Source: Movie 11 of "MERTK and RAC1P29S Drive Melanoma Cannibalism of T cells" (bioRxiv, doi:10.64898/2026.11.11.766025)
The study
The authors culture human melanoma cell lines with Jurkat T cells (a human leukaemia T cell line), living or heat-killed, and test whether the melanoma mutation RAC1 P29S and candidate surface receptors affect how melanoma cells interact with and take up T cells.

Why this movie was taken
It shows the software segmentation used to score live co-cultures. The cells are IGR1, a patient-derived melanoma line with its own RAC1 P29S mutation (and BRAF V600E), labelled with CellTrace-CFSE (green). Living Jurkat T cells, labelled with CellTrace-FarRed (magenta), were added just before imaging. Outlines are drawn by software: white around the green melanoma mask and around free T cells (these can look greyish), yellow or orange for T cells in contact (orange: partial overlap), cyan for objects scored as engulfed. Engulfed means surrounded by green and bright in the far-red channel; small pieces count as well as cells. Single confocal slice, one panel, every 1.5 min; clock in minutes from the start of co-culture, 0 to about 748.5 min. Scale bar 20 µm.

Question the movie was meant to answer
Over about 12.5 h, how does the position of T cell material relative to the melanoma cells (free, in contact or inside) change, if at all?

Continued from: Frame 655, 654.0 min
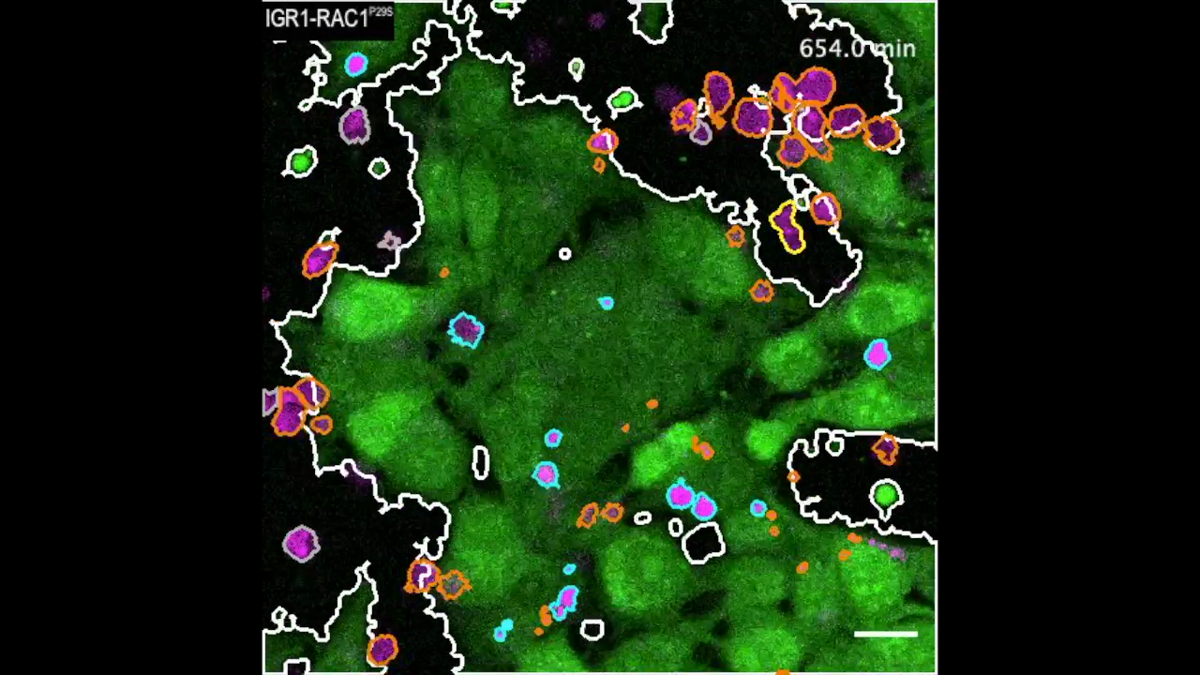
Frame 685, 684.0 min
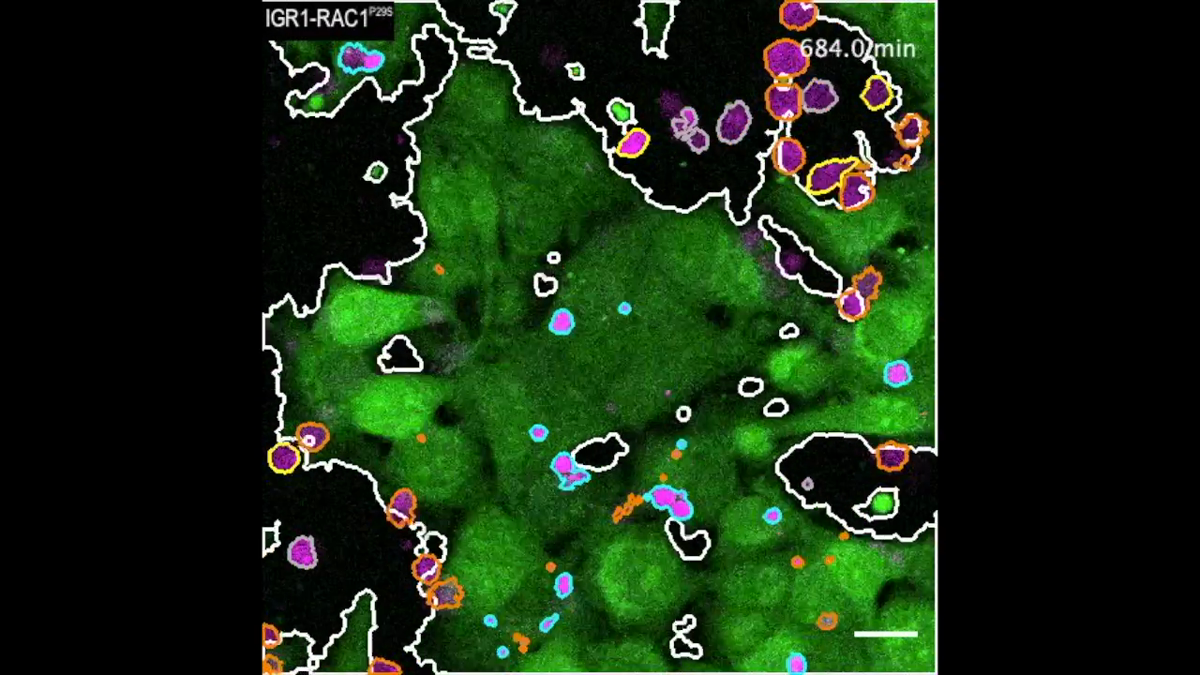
A living T cell now gives the clearest free-to-contact-to-overlap sequence, at the upper left, though entry is not proven. It is free at 654 min, touches the melanoma margin at 660 min, and by 667.5 min lies dim beside the bright retained body, staying within a few micrometres of it through 684 min. One engulfed outline surrounds both, so the dim T cell's score may be inherited from its bright neighbour. It travels about 15 µm, roughly 1 µm/min, so it may have crawled in, over or under rather than been pulled in; RAC1-driven wrapping is possible but unproven.

The main older bodies persist, and the upper-right one drifts about 9 µm with its CFSE ring intact. A new central body brightens from 667.5 min and scores as engulfed by 673.5 min, probably earlier material rising into the slice. The crescent-slit T cell instead reverts to partial overlap and fades to haze by 667.5 min, weakening that case.

Melanoma margins pinch off the right-hand pocket by 684 min, trapping FarRed haze. Above it, the advancing front withdraws and T cells follow its edge; one at the upper margin detaches.

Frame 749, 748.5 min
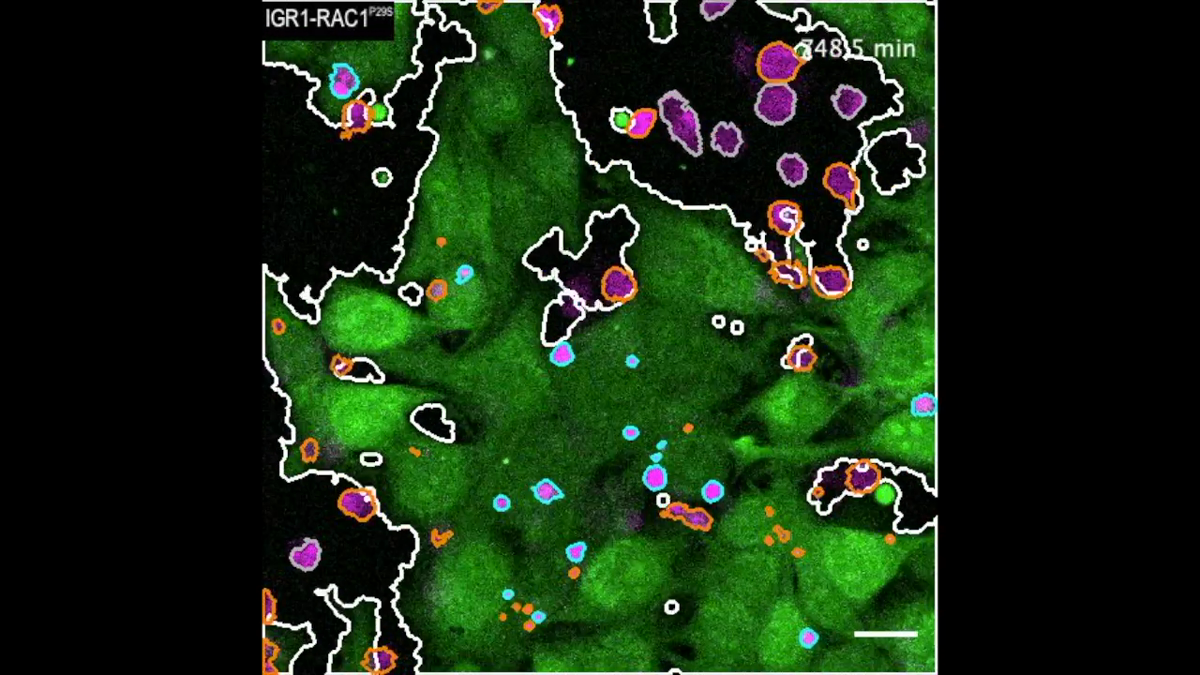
Melanoma cells end the movie holding many T cell bodies and pieces, mostly smaller and more compact than the T cells still free or crawling at their margins. About fifteen objects now score as engulfed, against one doubtful case at the start; more than half look under about 5 µm across, so fragments dominate. They are also bright, but the score requires strong FarRed signal, so brightness alone does not show that uptake condenses T cells. The upper-left pair keeps its score, mostly as one shared outline, while other T cells touch the margin beside it at 690–702 min and by 736.5 min. In the lower centre, two touching bodies separate by 696 min and end about 19 µm apart, each CFSE-ringed, suggesting independent retention. Condensation after uptake is plausible, but a similarly bright body lies free in the lower-left gap, so melanoma may also capture T cells already dying.

Other contacts stay reversible. The right-hand front recedes and T cells follow it into narrow clefts without scoring as engulfed. Small openings in the central sheet merge by 727.5 min, and two T cells come into focus there by 736.5 min; they may have been hidden above or below the sheet, so single-slice overlap still cannot prove uptake.

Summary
IGR1 melanoma cells accumulate T cell material, mostly late and mostly as small pieces, while intact T cells keep attaching, crawling and detaching. At 0 min, T cells lie in gaps or against melanoma margins, with one doubtful engulfed score that soon reverts. Contacts then turn over within minutes. From about 66 min, compact FarRed bodies persist within CFSE; the right-central one stays ringed for about 240 min before leaving the slice by 315 min. Upper-left, upper-right and lower-left bodies follow, some drifting as if carried by moving cells. The number of engulfed scores stays near three until about 400 min, then climbs as the melanoma sheet expands by about a third, closing gaps and sometimes trapping and releasing T cells. Melanoma cells also proliferate: one rounded cell cleaves into two at 373.5–378 min, and another probably divides at 513–525 min. Between 654 and 667.5 min, one T cell goes from free to contact to overlap with melanoma. By 748.5 min about fifteen objects score as engulfed. In other cells, Rac1 activity rises during engulfment and falls before phagosome maturation (PMC5380344). P29S speeds nucleotide exchange and impairs GTP hydrolysis (PMC12702776), so it probably favours protrusion and wrapping, but neither RAC1 nor actin is imaged here.

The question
T cell material shifts from almost entirely free or in contact to a mixture that includes many objects inside melanoma outlines. Engulfed scores average about three from 50 to 400 min, eight at 500–550 min and fifteen at 700–748 min. Pieces under about 5 µm rise from none to about eight, whereas whole-cell-sized objects stay at about two or fewer, so the score does not count swallowed cells. Free and attached T cells remain to the end. The movie answers the question partly: it shows accumulation and long retention, but a single slice cannot separate closed uptake from a T cell above or below the sheet, and many bodies appear inside without a visible entry. One body scored mostly as engulfed at 318–350 min travels about 24 µm along a seam between melanoma cells, as a crawling T cell would, so some scores are probably not uptake. In the study's matching segmented movie of wild-type RAC1 IGR1 cells, engulfed scores stay at roughly zero to three without rising, which agrees with an effect of P29S, but that field has less melanoma cover, giving fewer chances for overlap.

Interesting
1. Retained bodies are mostly smaller than free T cells (529.5, 748.5 min). They may condense after uptake, or melanoma may select dying T cells; a bright free body at the end supports the second. Their brightness is less informative, because scoring requires it. The size difference is fairly clear, its cause uncertain. A caspase reporter and death dye, followed in z-stacks, would show whether death precedes entry.

2. Several bodies keep strong FarRed signal for hours, the upper-left one for about 530 min, while small pieces become common late. Degradation may be slow and fragmentary, or melanoma may nibble pieces or take up existing debris; hyperactive Rac enlarges such bites in fly border cells (PMC13079925). Confidence is moderate for retention and low for breakdown. LAMP1 and pH-sensitive labels on T cells would test phagosome maturation.

3. Melanoma spreading encloses T cells in pockets, and one reopens at 582–589.5 min. Gap closure could be an intermediate step toward uptake or merely temporary crowding, and the late rise in scores coincides with greater melanoma cover. Trapping and release are fairly well supported; a link to uptake is speculative. Volumetric tracking with a melanoma membrane marker, plus Arp2/3 inhibition, would distinguish them.

